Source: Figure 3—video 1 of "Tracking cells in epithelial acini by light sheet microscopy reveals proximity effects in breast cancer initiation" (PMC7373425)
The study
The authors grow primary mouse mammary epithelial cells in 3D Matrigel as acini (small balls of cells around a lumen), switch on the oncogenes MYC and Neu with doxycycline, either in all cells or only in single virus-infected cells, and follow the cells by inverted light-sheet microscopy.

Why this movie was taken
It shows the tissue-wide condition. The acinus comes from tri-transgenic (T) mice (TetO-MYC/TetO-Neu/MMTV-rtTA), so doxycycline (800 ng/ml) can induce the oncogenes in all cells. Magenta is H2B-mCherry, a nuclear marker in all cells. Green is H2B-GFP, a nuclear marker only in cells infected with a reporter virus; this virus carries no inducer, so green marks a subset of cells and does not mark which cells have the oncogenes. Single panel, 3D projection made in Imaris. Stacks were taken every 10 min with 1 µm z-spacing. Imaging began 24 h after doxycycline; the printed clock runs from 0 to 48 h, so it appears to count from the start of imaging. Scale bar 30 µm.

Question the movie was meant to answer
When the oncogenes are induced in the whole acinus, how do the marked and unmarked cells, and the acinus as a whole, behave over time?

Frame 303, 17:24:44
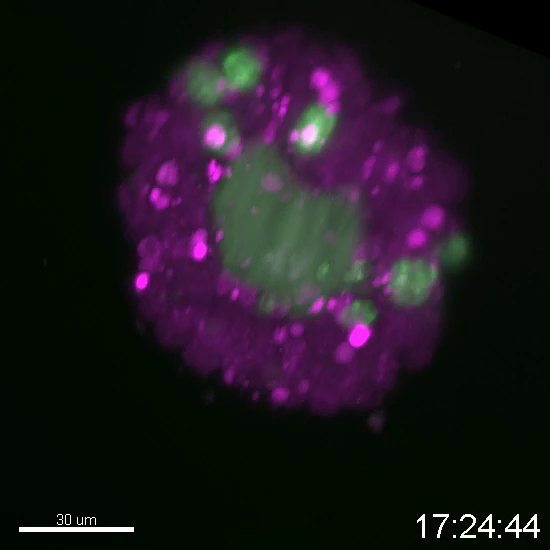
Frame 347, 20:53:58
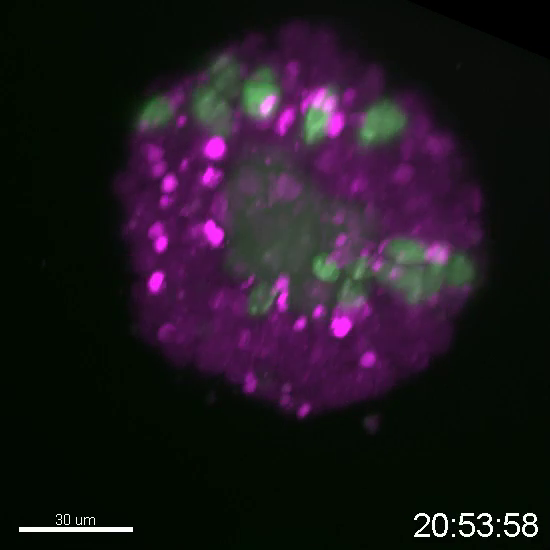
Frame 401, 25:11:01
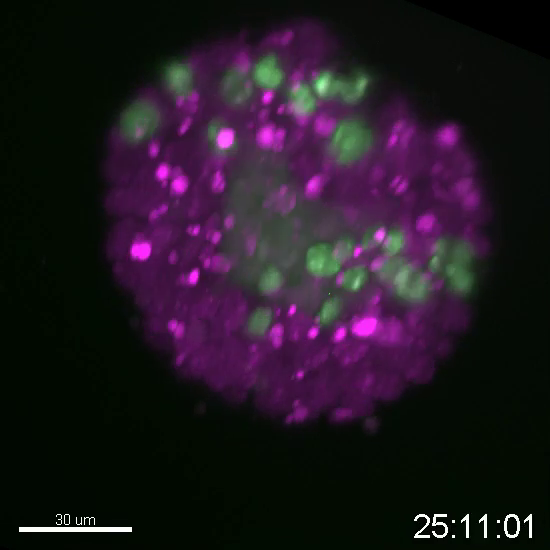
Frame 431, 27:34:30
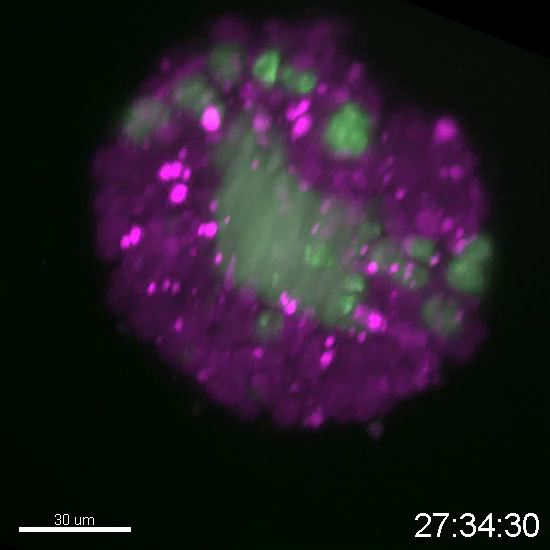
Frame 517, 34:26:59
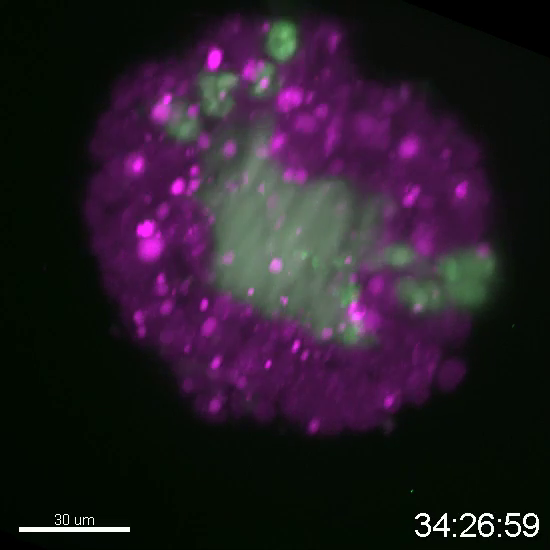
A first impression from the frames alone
Lumen signal collapses and refills in step with the burst of infected-cell division. Seen: the bounded haze is strong to about 18:12, weakens from about 19:06, is almost lost at 24:35, and returns sharply by 26:10-27:34. Infected divisions cluster at about 19:20-24:41, the same window. H2B-GFP nuclei nearby stay bright, so this is not a global signal loss. Known: mitotic epithelial cells round up toward the apical side and must remodel their junctions. Inference: dividing cells may crowd over or into the lumen, or may briefly make the wall leaky so contents escape and are replaced. A partial recovery near 22:00 and nuclei reappearing over the haze favour masking over leakage. One coincidence in one acinus is not proof.

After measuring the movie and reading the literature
Glow inside an oncogene-driven acinus fades and returns
In one tumour-forming mouse mammary acinus, the diffuse glow filling the cavity fell by about 60% over five hours and then refilled without the cavity collapsing, and only 5 of 15 counted divisions of marked cells happened while the glow was falling, so a link to division is not supported; the cause is untested.

The tests that would settle the cause could not be run: raw sections through the lumen, a tracer, a junction marker, a count of GFP-negative mitoses, and a second T acinus. What follows is one acinus in a rendered projection.

The lumen of this MYC/Neu-induced acinus slowly fills with a diffuse fluorescent material. Its haze climbs to about 105 display units at 19 h, drops to 66 by 20.9 h, recovers slightly near 22 h, bottoms near 50 at 24 h, and exceeds its old level by 28 h. GFP nuclei nearby drift only slightly and the background is flat, so a global signal loss is unlikely. All four lumen quadrants fall together. The paper's Fig 3a, seen from another side, shows haze at 40 h on doxycycline, none evident at 48 h, and haze at 56 h. Masking by cells crowding over the lumen is therefore unlikely.

'Collapse' is wrong. Along lines free of GFP nuclei, width rises from 140 to 159 pixels and height goes from 151 to 126 and then 146, so projected size stays within about 10%. The same measurement ignores pure dimming and detects a 15% stretch. The widening goes against my earlier claim of constant size and could contribute some dilution, but conserved contents would need about 37% in every direction. Depth was not seen.

Is division the trigger? I timed 15 GFP-cell divisions. Haze was falling at 5 of 9 in the 19-25 h wave and at 0 of 6 in the 2-8 h wave: 5 of 15, against 26% of all times. Three of nine late-wave divisions came during steep recovery. In favour of a link, both falling steps have divisions at or near their start. Against it, two lumen-bordering cells divided together at 7.3 h with no dip, although haze was dim then. The link is not supported, but tissue-wide mitosis is not excluded. Later, smaller dips at 33.5 and 38.3 h were not scored for division.

My best reading, inferred, is exchange across a wall losing polarity, with replacement from the plentiful dying cells the authors describe. No escaping signal was detected. Changed pH or quenching is the main alternative; red and green are mixed in the render, so red cannot test it. The two B-acinus movies have no comparable haze.

The nearest paper opened reports mitotic barrier leaks in flat MDCK monolayers. What remains new is only the fade-and-refill itself, which Fig 3a shows without comment.

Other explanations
1) Cells crowd over or mask the lumen (favoured by the first reader): about 5%. Against: 4 of 4 quadrants fall together; same dip in Fig 3a from another side. 
2) Mitosis opens the wall: about 15%. For: 5 of 9 wave-2 divisions occur during falls, and both falling steps begin near divisions (19.1-19.4 h; 23.0-23.6 h); mitotic leaks are known in MDCK. Against: 0 of 6 wave-1 divisions, 3 of 9 wave-2 divisions during steep recovery. Wave 1 is a weaker test because haze was then dim (30-58). GFP-negative mitoses uncounted, so not excluded.
3) Dilution by swelling: sole cause about 10%, contributor plausible. For: width +13% in the main dip and wider (156-160) at 33-34 and 38 h. Against: conserved contents would need about 1.37-fold in every direction, which the control shows would be seen in-plane; height did not grow; width was also 156 at 35-36 h when haze was bright. Depth unmeasured.
4) pH, quenching or other brightness change: about 25%. Red falls with green (r 0.98-0.99), but red and green are mixed in the render (R/G at least 0.37), so this tests nothing.
5) Optical or display artefact: about 10%. Against: nuclei beside the lumen are nearly steady. Raw stacks unseen.

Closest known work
Nearest opened: PMC11744050, barrier leaks during mitosis (notably telophase) in MDCK monolayers. Same: the idea that division can open an epithelium. Different: flat monolayer, basal streptavidin assay, no lumen emptying. What is left as new is only the observation that luminal fluorescence in a T acinus fades and refills over hours without collapse.
PMC12807866 (opened, passages): permeability and proliferation set lumen pressure and shape in pancreatic organoids, dextran entry; no cycling of content in the passages read.
PMC7373425 (source, opened): the same acinus; the dip is visible in Fig 3a, not discussed.
PMC10546075 (abstract only): spontaneous human blastocyst collapse, a cavity losing volume.
Work on blastocyst leakage at mitosis is recalled, not retrieved; a lead only.

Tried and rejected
Whole-lumen half-max area and single edge positions: unreliable where GFP nuclei abut the edge. Restricted-window area: cropped on the right, so superseded by nucleus-free spans with stretch and dimming controls. Integrated haze: contaminated by GFP nuclei. Red as an independent tracer: not separable. Automated mitosis detection by nuclear brightness: too coarse, so divisions were scored by eye by one reader. GFP-negative mitoses: not attempted, apoptotic bodies swamp the magenta projection. Divisions in the 33.5 and 38.3 h dips: viewed, not counted, so my earlier use of them as evidence against mitosis is withdrawn. Ten literature searches returned no matching report; they cover titles and abstracts of open papers only.

